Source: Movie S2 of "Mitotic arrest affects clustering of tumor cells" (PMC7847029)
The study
The authors film human MCF-7 breast cancer cells gathering into clusters in vitro without anchorage to a substrate, and test how cell cycle state, microtubule drugs and actin drugs bear on it.

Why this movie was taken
It follows one control (untreated, unsynchronized) cell in a single-cell-scale assay. About 15-20 cells settle in a PDMS micro-well treated with Pluronic to prevent attachment. Cells stably express LifeAct-mCherry, a reporter of filamentous actin, shown in grey. Widefield fluorescence, 10X objective, one image every 10 s according to the methods. Both panels show the same field; on the right, a white line marks the region of interest used to measure the shape of the followed cell. Other cells may be in view; the methods say parts of other cells, background and debris were manually cleared before analysis. The printed clock runs from 00:00 to 60:00, read as minutes:seconds. Scale bar 10 µm.

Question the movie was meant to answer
What do the outline and LifeAct signal of a single unanchored cell look like over the first hour of the clustering assay, and do they change with time?

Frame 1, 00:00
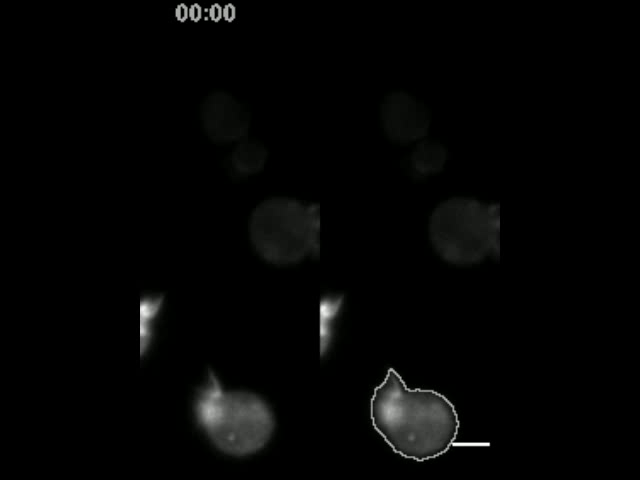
An MCF-7 cell with no substrate to grip has no focal adhesions to spread it, so its shape depends mainly on its own cytoskeleton. In suspended cells generally, a contractile actomyosin cortex under the membrane rounds the cell against internal pressure, while local actin assembly or cortical weakening pushes out protrusions and blebs. MCF-7 cells also carry E-cadherin, which can hold neighbours together once they touch. Pluronic blocks attachment here, so the movie asks whether an untreated cell stays a passive sphere or keeps remodelling its actin and outline, which could help it reach and hold neighbours.

At the start this cell is already polarized. Most of its body, roughly 18 µm across, is smooth and rounded with diffuse LifeAct, but one flank bulges and concentrates the reporter, and a tapered spike several micrometres long extends from it. The enrichment probably marks an F-actin-rich protrusive or contractile domain, although in widefield a thicker or folded region would also look brighter. The followed cell touches no visible neighbour, so the spike does not need a visible contact to exist. A bright cell at the field edge also bears a pointed protrusion, whereas the dim, rounder cells probably express less LifeAct or lie out of focus. One frame cannot show whether the spike is growing or retracting.

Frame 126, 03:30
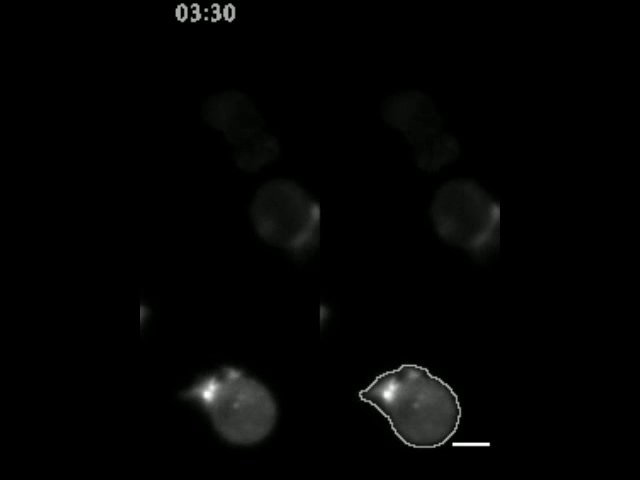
The cell keeps its polarity but rebuilds its active pole within minutes, so this is not a passive sphere. The spike persists and lengthens slightly until about 01:50, then within 30 s shortens or folds down, leaving a low LifeAct patch on the cortex. Its neighbouring bulge breaks into small foci and fine projections by 00:40, fans out, becomes a blunt lobe, and by 03:30 condenses into an intense focus behind a new tapered tip.

This pace fits rapid actin turnover, with assembly extending protrusions and disassembly or myosin pulling withdrawing them; LifeAct alone cannot separate these, and the blunt lobe could have begun as a bleb. The rest of the body stays smooth and round, suggesting a stable, tensed cortex there. An internal bright spot shifts toward mid-body, so rolling of the unanchored cell may explain part of the reorientation. No contact is seen, so the remodelling appears spontaneous.

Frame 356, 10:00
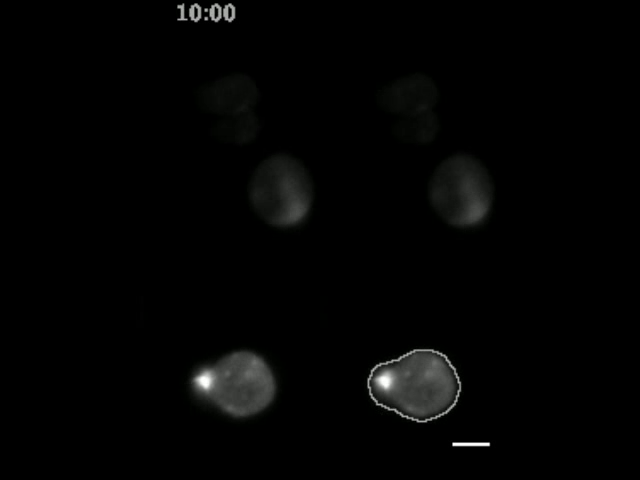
The cell keeps its actin activity at one pole and cycles that pole between spread and condensed states. By 04:40 the tapered tip has given way to a broader cap with several short projections. At 05:40 a dim-centred lobe with a LifeAct-rich base and edges stands out from the cap. This could be a ruffle, or a bleb regaining its cortex. The pole then rounds up, spreads into a fainter skirt with a pointed corner by 07:50, and shortens to a blunt cap with a bright rim at 08:50. By 10:00 LifeAct is gathered into one intense focus in a short nub, giving the cell a smooth pear shape.

This gathering probably reflects actomyosin contraction of the protrusive network, though an end-on view could also concentrate the signal. The pole swings modestly around the cell, consistent with slow rolling, while the rest of the cortex stays round. The nearest large neighbour also forms and loses projections at one LifeAct-rich side without visibly touching the followed cell, so this behaviour is not unique to it.

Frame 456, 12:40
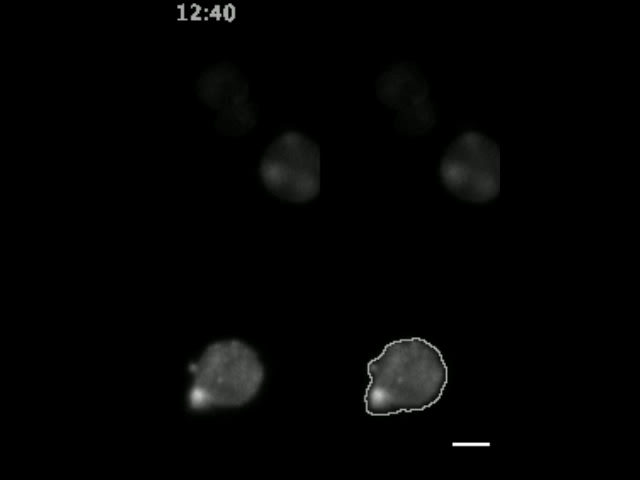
The cell runs another round of opening and regathering at its active pole, and this time the F-actin reassembles at a shifted site. The compact focus frays into a short pronged fan by 10:20, then splits into smaller foci with a faint skirt. By 11:20 the skirt has become a dim lobe along one flank, with LifeAct-rich foci at its base. The lobe shortens by 11:50, and by 12:40 most of the signal is a focus on that same side, weaker than at 10:00. A small knob remains beyond a notch, probably a remnant or a new protrusion.

The lobe extends before the focus reforms on its side, so biased protrusion followed by contraction could move the pole; shifting internal spots mean rolling may also contribute. The rest of the body stays rounded. The nearest large neighbour changes from one LifeAct-rich side to several patches, again without visible contact with the followed cell. The dim pair stays closely apposed while turning, which is compatible with adhesion but does not prove it.

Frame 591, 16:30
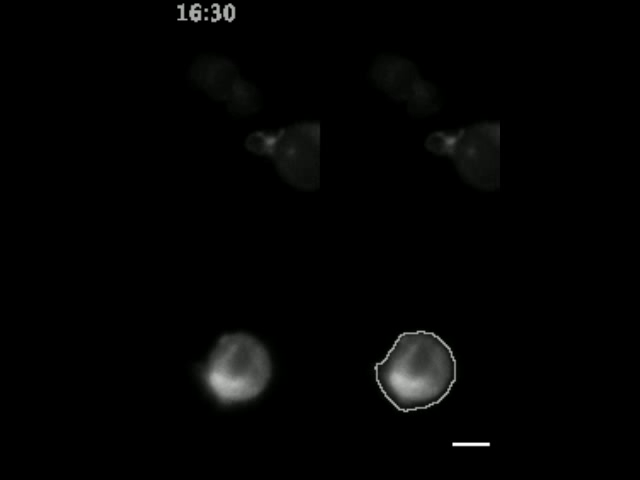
The cell pulls in its projections, extends once more, then spreads its F-actin into a broad crescent rather than a point. The nub and side knob merge into a rounded cap by 13:20, and LifeAct regathers into one intense focus at 14:00 with little protrusion. By 14:30 a faint skirt fans out beyond a weaker focus; it is largely withdrawn by 15:10. The signal then broadens, and by 16:30 it curves around a dim interior, probably the nucleus, with only a faint fringe outside. The actin network may be spreading along the cortex, or rolling may be turning the active pole toward the objective, which would also make the cell look rounder without its protrusions being lost.

The large neighbour shows protrusion more clearly, and its projection may briefly touch another cell. A LifeAct-rich cone at 14:00 reaches the blurred edge of the nearer dim cell by 14:20 to 14:30, and a gap is clear again by 14:50. If they touched, they did not hold, though blur hides a true junction or a difference in depth. The projection then fans out by 15:10, shortens, and becomes a rounded lobe with a thin actin rim and bright neck by 16:30. That fits a bleb that has rebuilt its cortex.

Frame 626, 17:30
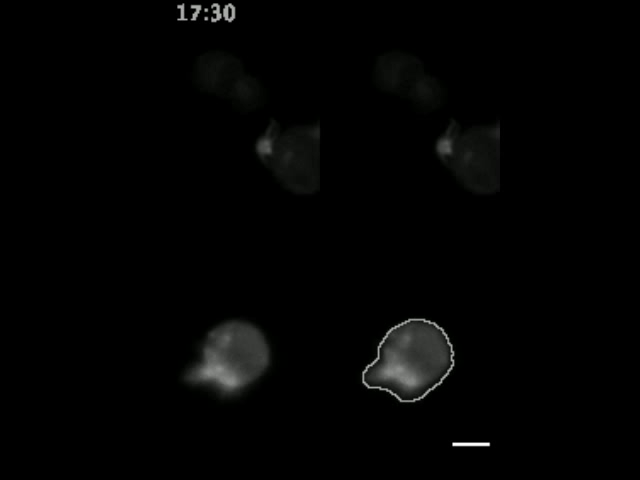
The cell converts its broad actin crescent back into a polarized protrusion within a minute. LifeAct first gathers toward one flank, forming a focus there by 17:00 with only a faint fringe outside. A tapered projection then emerges at 17:10 and by 17:30 reaches roughly 5 µm beyond the body, with the brightest F-actin at its base and in the adjoining shoulder. Because the focus precedes the clear projection, local actin assembly may drive it, or contraction at the base may push cytoplasm outward. The crescent and dim interior fade together while internal spots shift, so rolling probably also swings an existing protrusion into profile. That favours the earlier idea that the rounder outline at 16:30 partly reflected viewing angle.

The large neighbour's actin-rimmed lobe shrinks and fills with LifeAct within about 40 s, by about 17:00, then becomes a compact focus with a thin side projection by 17:30. This strengthens the bleb reading: in other cells, a cortex rebuilt inside the bleb pulls it back over about 1-2 min (PMC4632591), so this retraction is on the fast side.

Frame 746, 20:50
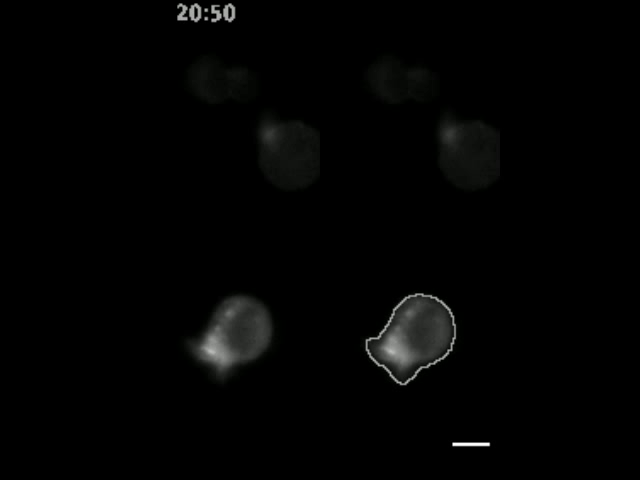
The cell runs through another protrude-and-gather cycle, now opening its active pole into several projections. The single projection becomes a tapered cone by 18:00, with an F-actin focus at its base, then shortens to a blunt cap by 18:30 as LifeAct again forms a crescent around a dim interior. By 19:10 short points surround an intense focus, and at 19:40 streaks fan from that focus, suggesting actin bundles or membrane folds drawn together by contraction. The focus spreads into a broad band with a blunt skirt by 20:10, and two pointed corners flank the LifeAct-rich base at 20:50.

The crescent's return supports a recurring state, though shifting internal spots keep rolling plausible. The whole cell shifts several micrometres without visible contact; drift or rolling could explain this, so it is not evidence of migration.

The large neighbour's projection curls into a hook, then shortens and becomes dim and diffuse. Actin loss or movement out of focus could explain that.

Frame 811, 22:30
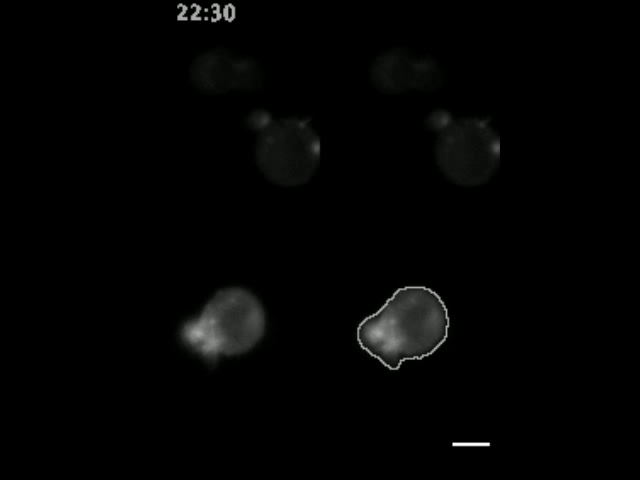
The cell gathers its split active pole into one dominant lobe, while a small second projection persists beside it. The two corners soften into a blunt skirt by 21:10, and at 21:30 LifeAct forms separate foci with a streak running into one prong. The signal then shifts toward the other side, forming a compact focus at 21:40 and a short bar across the lobe at 22:00. By 22:30 it has loosened into several patches within a rounded lobe. One possibility is that contraction draws the network together before it relaxes or disassembles; rolling could also change the view. The body stays smooth. Its small displacement is partly shared by the other cells, supporting drift over migration.

The large neighbour's dim projection sharpens into a LifeAct-rich hook by 21:40, then shortens into a rounded knob on a narrow neck. A fine spike appears elsewhere on its cortex by 22:30, so it can protrude at more than one site. The signal's return argues against lasting actin loss at 20:50, but cannot separate renewed assembly from refocusing.

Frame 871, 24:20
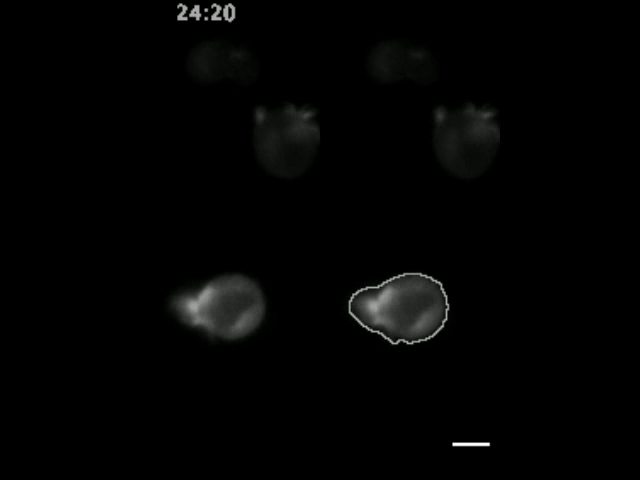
The cell merges its split active pole into a single tapered protrusion, then gathers F-actin at that protrusion's neck. The second projection sharpens at 22:50, but by 23:10 both have become blunt, weaker lobes. LifeAct forms two foci at the base by 23:30. These blend into a band as one cone extends, narrowing to a point by 24:00. By 24:20 an intense focus sits at the neck, with a dim, rounder cap beyond it. Assembly may have driven the cone, and contraction at its base could now be squeezing cytoplasm into the cap; a tilted tip could look similar.

A dim interior, probably the nucleus, becomes clearer from 23:30, with a LifeAct band on its far side. This could be cortical actin or thicker cytoplasm brought into view by rolling. All the cells shift the same way, again supporting drift.

The large neighbour shortens its knob while its fine spike broadens into a cap with several short projections, so its activity shifts between sites.

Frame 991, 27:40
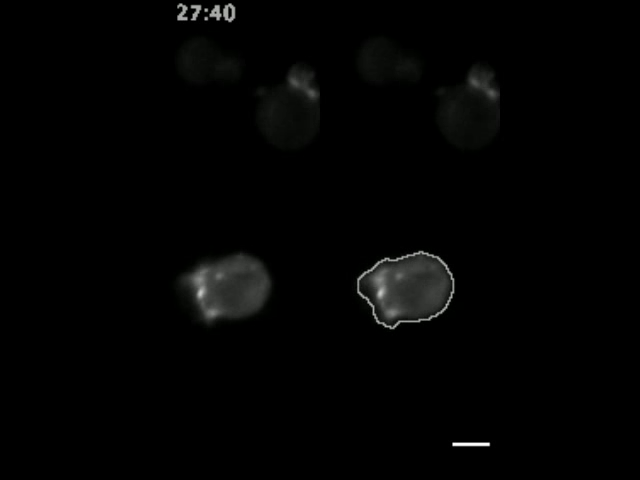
The cell breaks its single F-actin focus into a row of foci and sends out several fingers at once. The neck and cap collapse into a blunt pole by 24:50, and an intense focus forms on one side by 25:30. A curved projection then emerges from the other side by 25:50. By 26:30 to 27:00, slender LifeAct-containing fingers splay from the flank, resembling bundled-actin protrusions or retraction fibres more than blebs. By 27:40 they have shortened to nubs, leaving separate foci along the pole's base, so contraction may now be acting at several sites rather than one. The far-side band fades while the body stays smooth, consistent with rolling.

The large neighbour's projections lengthen into a streaked fan by 25:50, gather by 26:30, and give way to a rounded lobe with LifeAct-rich foci at its neck, so one site can switch between spiky and bleb-like forms. It and the followed cell shift the same way while the dim pair moves little, so drift is uneven. No contact with the followed cell is visible.

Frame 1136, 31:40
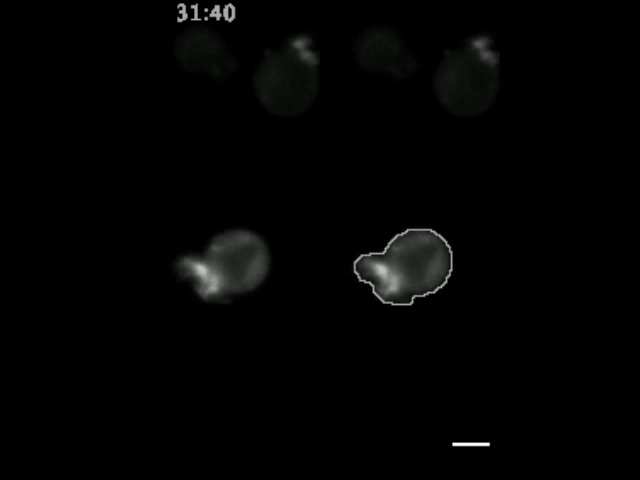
The cell gathers its separate F-actin foci into one, extends a lone spike, then rebuilds the pole as a thick lobe. By 28:20 the fingers are gone and LifeAct forms a band along a blunt pole. This becomes an intense focus at 29:00 while a thin, LifeAct-containing spike emerges beside it, reaching about 7 µm by 29:40. The spike probably contains bundled actin, so the pole can condense at one site while extending at another. By 30:20 the spike has shortened into a ragged skirt. At 30:40 to 30:50 a straight LifeAct-rich rod about 6 µm long lies beside a compact focus on the spike's side, probably a tight actin bundle or a membrane fold. The rod breaks up by 31:00, leaving that focus brightest, and at 31:40 a stout lobe projects beyond a notch with dense F-actin at its base.

From 28:20 the dim interior and the band beyond it turn by only about 10°, so rolling explains little of this remodelling.

The large neighbour's lobe gives way to prongs and then clustered foci. The cells again shift together unevenly, without visible contact with the followed cell.

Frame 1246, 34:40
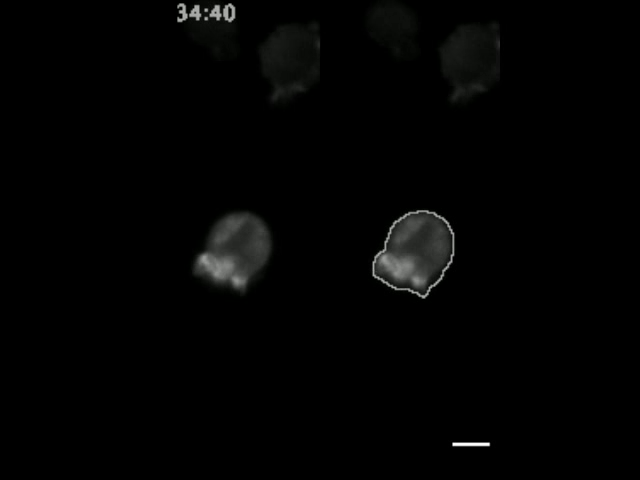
The cell again condenses its F-actin, sends out a spike and pulls it back, but this time it keeps two active sites at the pole. The stout lobe collapses into streaks by 32:10, and by 32:40 LifeAct is split between an intense focus and a thin streak along the opposite edge, probably a bundle or membrane fold. Short projections surround the focus at 33:10. A slender spike then reaches about 8 µm by 33:40 while the focus weakens, shrinks to a stub with an intense focus by 34:10, and merges into a broad patchy cap with a second small point by 34:40. Actin may be redistributed from focus to spike and regathered by contraction as it retracts.

The dim interior and its sharp-edged band stay recognizable but turn about 20°, the same way and about as far as the pole. Slow turning of the whole cell therefore explains the pole's swing, but not its rapid changes between focus and spike, and the pole seems to stay fixed to the cell.

The large neighbour's clustered foci fade or leave view, and a frayed LifeAct-containing projection grows on its opposite side, facing the followed cell. The followed cell's pole still points away across a wide gap, so nothing here shows directed reaching. The cells' shared shift again fits drift.

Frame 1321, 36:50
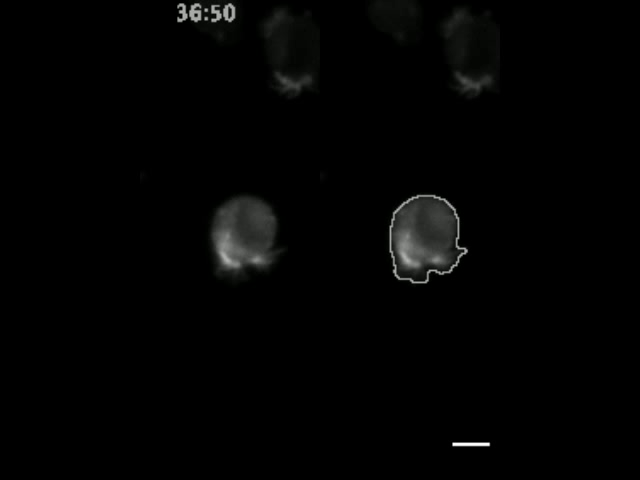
The cell turns its two active sites into a matched pair of prongs, then remodels each differently. By 35:00 the patchy cap has sorted into two LifeAct foci, each with a projection, and by 35:40 both extend as prongs several micrometres long with F-actin at their bases. They shorten within 30 s, leaving one very intense focus and one weaker. By 36:30 the stronger focus has spread into a broad patch, and at 36:50 it forms a curved band with a faint fringe outside, while the other site sends a thin spike sideways. Contraction at each base probably retracts its prong, with the two sites only partly coupled.

The dim interior turns by roughly 30-45° and its bordering band fades, so rolling contributes more than in the previous few minutes.

The large neighbour's frayed projection becomes a cone, then an actin-rimmed lobe at 36:10, and collapses into splayed streaks by 36:50 as LifeAct also appears on its opposite side. The wide gap remains, and the followed cell's pole still faces away.

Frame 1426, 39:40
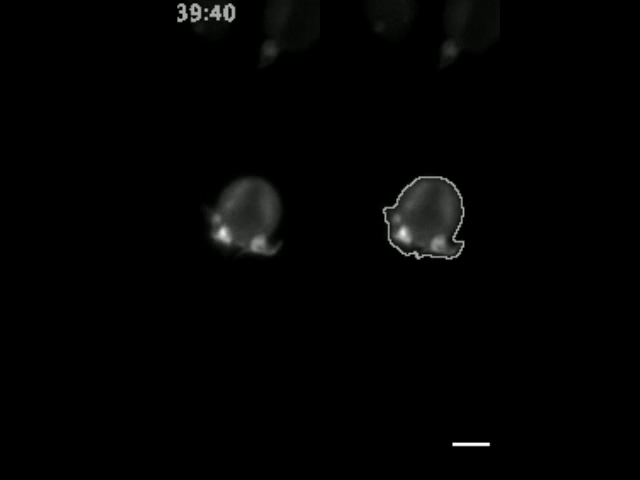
[clock 39:40] The cell links its two active sites with a continuous F-actin band, then separates them again into compact foci. By 37:10 a LifeAct streak connects the intense focus to the base of the sideways spike. By 37:50 this is a bar across the whole pole, with a dim lobe beyond it and the spike swung outward to about 6 µm. The bar persists at 38:10; by 38:50 the lobe and spike have shortened and LifeAct sits at two corners, with little between. The bar may be a contractile network at the lobe's base pulling it back, or a ring of actin seen edge-on. By 39:40 the foci lie farther apart, one with a curved hook and the other beside a small third focus and fringe, so the sites again act separately. The dim interior tilts, consistent with some rolling.

The large neighbour turns its streaks into an actin-rimmed lobe by 37:50, then gathers LifeAct into one focus with a tapered tip. Both cells shift the same way, fitting drift, and remain widely separated.

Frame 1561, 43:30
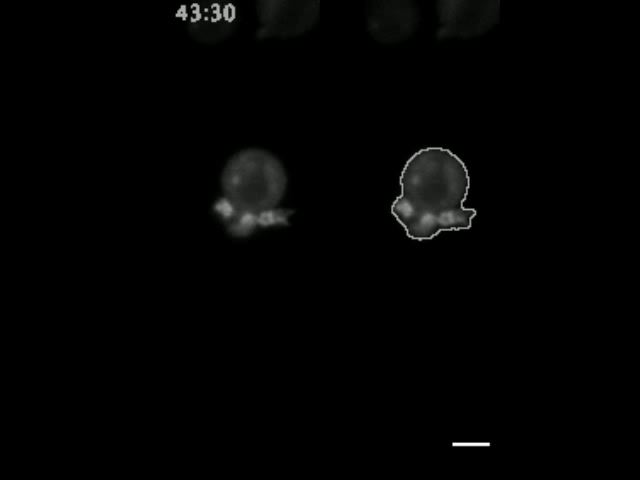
The cell turns its two F-actin foci into a pair of long, leg-like protrusions, then collapses them into several weaker sites. The fringe beside the third focus first extends as a thin side spike by 39:50 and is withdrawn by 40:30. At 40:40 the two main foci are joined by a curved LifeAct band with little outside it, and by 41:00 they separate into short streaks. By 41:30 both sites open into lobes with LifeAct concentrated at their bases, and by 42:10 streaks fan from those bases. By 42:50 the legs reach roughly 8-10 µm and lie nearly parallel. The streaks probably are actin bundles or folded membrane, so these look more like actin-supported extensions than smooth blebs. Within 40 s they shorten into a side knob, a rounded lobe and a pronged, ring-like patch, none as intense as the earlier foci, so retraction need not end in one compact focus. Disassembly may accompany contraction here.

The body stays smooth and becomes rounder as its dim interior changes shape and an internal spot sharpens, so some rolling is likely.

The large neighbour's tapered focus flattens, briefly brightens again by 42:10, then fades. Both cells shift the same way, again fitting drift, without visible contact.

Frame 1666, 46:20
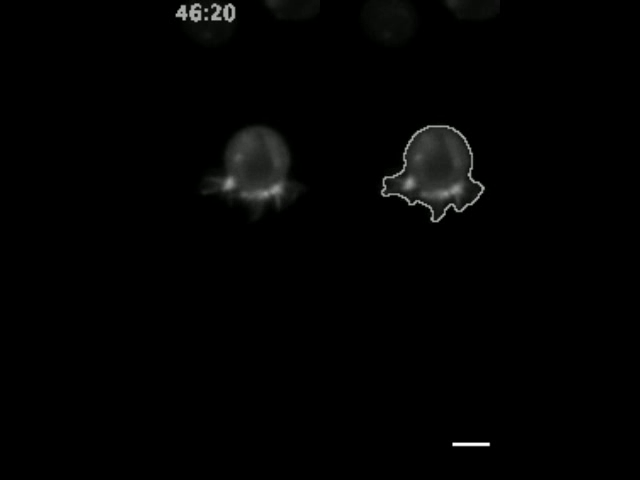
The cell rebuilds its scattered F-actin sites into a band across the pole, then sends out a crown of projections from it. By 43:50 the lobes fuse into a blunt skirt with one intense focus, and by 44:30 LifeAct forms a wavy band whose ends run into two opposite, wing-like projections, with a faint skirt between. The wings shorten within about 20 s as the band becomes patchy. A tapered spike and compact foci follow by 45:30, and spikes splay from both sides by 45:50. At 46:20 fans and points reach roughly 5-7 µm around a persistent LifeAct arc at the body's edge. As with the bar at 37:50, the arc may be a contractile base that anchors and retracts projections, or folded cortex seen edge-on.

The body stays smooth, and from 43:50 its dim interior holds a similar orientation, so rolling explains little. The large neighbour shifts the same way and partly leaves view while the dim cell hardly follows, again fitting uneven drift.

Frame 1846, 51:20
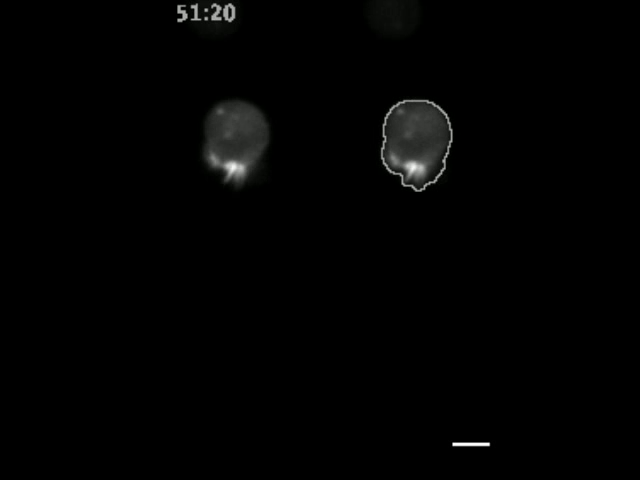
The cell draws its broad crown of projections into a narrow pole, then into one dominant F-actin focus. By 47:10 the wide fans have collapsed into two LifeAct-rich sites, one bearing a tapered, actin-edged fin. A short skirt joins them at 48:00, and by 48:50 the pole has shrunk from about 28 µm tip to tip to about 16 µm, with streaks on one side and a looped, rimmed lobe on the other. Two adjacent foci lie beneath a dim cap at 49:40. By 50:30 they give way to one focus with radiating streaks and a spike, which shortens into prongs by 51:20 as a weaker focus bulges beside it.

The dim interior holds its orientation through the first narrowing, favouring real retraction, probably by actomyosin contraction with actin disassembly. It fades from 49:40 as internal spots shift, so rolling may contribute to the later merging. The large neighbour has left view, yet remodelling continues without visible contact.

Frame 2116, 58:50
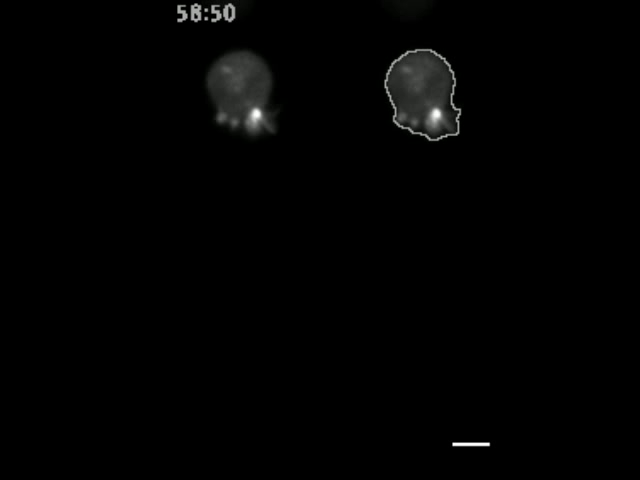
The cell keeps cycling between a spread actin band, separate legs and a compact focus, and it ends with its dominant F-actin site on the opposite side of the pole. From 51:30 to 52:20 the focus bears a fine spike beside a broad, dim skirt. By 52:30 it opens into an oblique band with a wing reaching about 5 µm from one end. By 53:50 the main wing extends from the other end. Both are withdrawn by 55:10, leaving a focus and a short bar above a dim lobe. Two streaked legs follow at 56:20, then a hooked projection at 57:40 opposite the brightest focus. By 58:50 the hook's side holds an intense focus with V-shaped prongs, while the other side keeps two weak foci. Local contraction may have condensed actin there, but internal spots shift too, so rolling may contribute.

From 55:10 to 57:40 the spots barely move, so the legs and hook are probably real remodelling. The body stays smooth and shifts about 14 µm away from its active pole, while the dim cell ahead moves only about 4 µm that way. The gap between them narrows from about 18 to 8 µm, but with the pole trailing, uneven drift rather than reaching is the likelier cause. Near one hour, the activity shows no obvious decline.

